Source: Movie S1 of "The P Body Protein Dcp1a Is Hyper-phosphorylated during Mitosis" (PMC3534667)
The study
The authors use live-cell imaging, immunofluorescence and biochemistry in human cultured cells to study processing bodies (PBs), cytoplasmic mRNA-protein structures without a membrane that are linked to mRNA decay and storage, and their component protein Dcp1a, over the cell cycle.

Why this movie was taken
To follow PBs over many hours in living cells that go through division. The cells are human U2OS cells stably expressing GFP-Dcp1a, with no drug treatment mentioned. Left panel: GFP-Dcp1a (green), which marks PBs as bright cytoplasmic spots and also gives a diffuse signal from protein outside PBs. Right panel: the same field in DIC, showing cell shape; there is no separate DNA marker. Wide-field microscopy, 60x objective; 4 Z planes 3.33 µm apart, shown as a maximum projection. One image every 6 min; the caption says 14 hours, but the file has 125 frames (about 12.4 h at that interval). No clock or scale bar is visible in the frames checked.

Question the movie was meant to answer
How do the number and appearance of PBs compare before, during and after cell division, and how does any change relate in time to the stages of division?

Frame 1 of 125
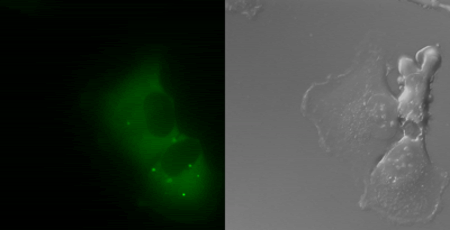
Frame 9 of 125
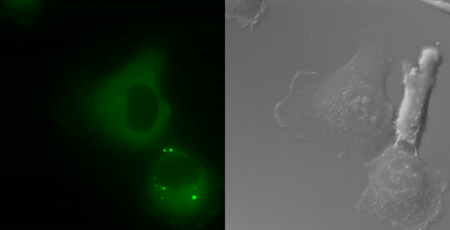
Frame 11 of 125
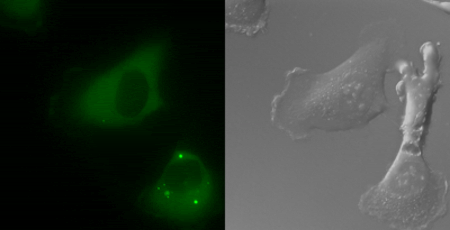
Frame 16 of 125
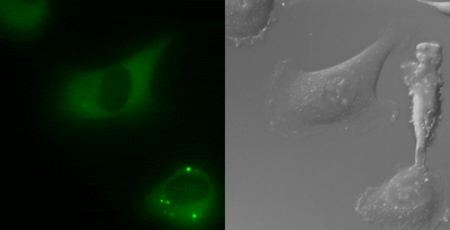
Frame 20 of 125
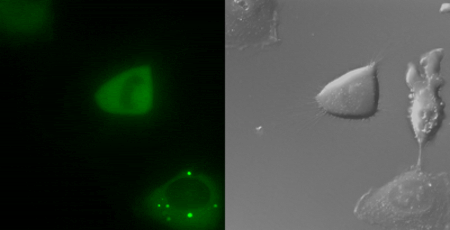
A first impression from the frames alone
Cells hold more PBs after division than their mothers showed just before it. Seen: the upper mother shows only one faint PB during the 1.8 h before rounding, yet its daughters carry about six and about four by frame 53. The lower cell holds roughly four to six PBs before rounding and about ten afterwards (frames 91-103). Established: simple sharing of a dissolved pool would give each daughter about half the material. Inference: mitosis may reset PB nucleation, so one soluble pool condenses into more sites, or early G1 may release more repressed mRNA to PBs. This is the reverse of the premitotic peak reported in the study's companion recording. Wide Z spacing, an edge position and a possible second nucleus all limit the counts.

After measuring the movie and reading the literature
One near-empty mother cell had spot-rich daughters
In one of four filmed divisions, a mother cell showing almost no P-body spots gave daughters with about six to eight and about four, but the other three divisions do not show a clear per-cell rise, and the paper already reports this same cell as an example of mother and daughter spot numbers not being correlated.

P-bodies dissolve when these cells divide and re-form in the daughters. The first reader saw more after division than before in both lineages of Movie S1 and proposed that mitosis resets their nucleation. The rise is clear in one of the four divisions I could follow, and the paper already reports that one.

In the upper lineage the mother shows no more than one P-body in any of 18 frames before rounding, by a cut that finds 6+4 in her daughters at frame 53 and 7+3 at frame 59. Total GFP is similar before and after, while the P-body share rises from at most 0.2% (0.6% at the loosest cut) to about 2.4%, then falls again. In-focus spots as bright as the daughters' would have been found in the mother. Blurred ones would not: most synthetic spots spread to the size of a defocused body were missed. With only four planes 3.33 µm apart, some of the mother's P-bodies may be hidden.

The lower lineage does not support a per-cell rise. Before rounding it has 7-11 spots at its best-seen time, not four to six, and it then drifts out of the frame. Afterwards two nuclei are visible, so the later 7-17 spots belong to two daughters or a binucleate cell. I could not assign spots to each.

Movie S2 adds two divisions. The marked mother has 32-33 spots and her two daughters 29-37 together, about half each. Her neighbour, cropped at the edge, shows 30-40 before and roughly 15-17 in its one fully visible daughter.

So the tally is one up, two down and one unresolved. The best reading is ordinary variation between cells with fresh assembly after each division. This agrees with the paper's fixed-cell means, 4±2 in G1 and 7±3 in S/G2: the daughters are ordinary and the mother is the outlier. Why she had so few is untested. Early dissolution is possible, though two other mothers kept bright P-bodies until shortly before rounding. Imaging stress has no control here. No mechanism, whether nucleation reset or mRNA release, was tested.

The source paper uses this same cell for this same point: two P-bodies before, four and seven after, as an example of no correlation, summarised as 'no memory'. What is left is a rough signal share from one lineage, which would need fine Z steps and many lineages to mean more.

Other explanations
1. General mitotic reset giving more sites per cell (about 5%). For: 1 of 4 lineages. Against: 2 of 4 lineages fall per cell, 1 unresolved; G1 below S/G2 in the paper.
2. Mother's PBs hidden by defocus or 3.33 µm Z steps (about 20% as the main cause). For: blurred synthetic spots are missed; her one spot blurs and fades; the paper marks two PBs where I detect at most one credible one. Against: in-focus spots would be seen, her nuclear outline is sharp, and several PBs would all have to stay out of focus for 18 frames.
3. The mother was already dissolving PBs long before nuclear envelope breakdown (about 20% as the reason for her low count; compatible with the best explanation). For: PBs vanish during or minutes before breakdown in the paper. Against: her count is low for the whole 1.8 h seen, whereas the lower cell keeps bright PBs until about 1-2 frames before rounding and the Movie S2 marked cell keeps 33 one 15-min frame before. Her earlier state was not filmed.
4. Imaging stress or time raises PBs (about 10%). Against: upper-lineage numbers and share fall again by frames 75-81. No unirradiated control, so untested.
5. Merging of two daughters plus edge cropping as the source of the lower cell's apparent doubling (about 85%). Seen: two nuclei and an exit from the frame. Spots were not split by daughter; the cell outlines in DIC are unclear.

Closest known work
PMC3534667 (opened, main sections and searched passages; the source): same cell, 2 PBs before and 4 and 7 after, read as no correlation. Differs only in lacking PB share of total GFP and the lower lineage. Nearest other paper opened: PMC4356155 (passage only): GW bodies largest and most abundant in late S/G2, in line with mothers usually having more; no mother-daughter tracking in that passage. Not opened, openings only: PMC9987799, PMC13615683, PMC4773245 (PB assembly, DYRK1B control, GW/P-body dynamics). Left as new: only a rough, single-lineage PB share estimate. Five searches over open titles and abstracts.

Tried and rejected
Rejected: in-focus detectability as the whole cause; gross GFP loss; a general per-cell rise. Went against me: blurred spots are missed in the mother; my draft mixed detection cuts (corrected); at cut 8 the mother shows 0-6 detections; the paper sees two PBs in the mother where I see one. Not possible: splitting lower-lineage spots by daughter, recovering Z planes, or testing correlation with four lineages.

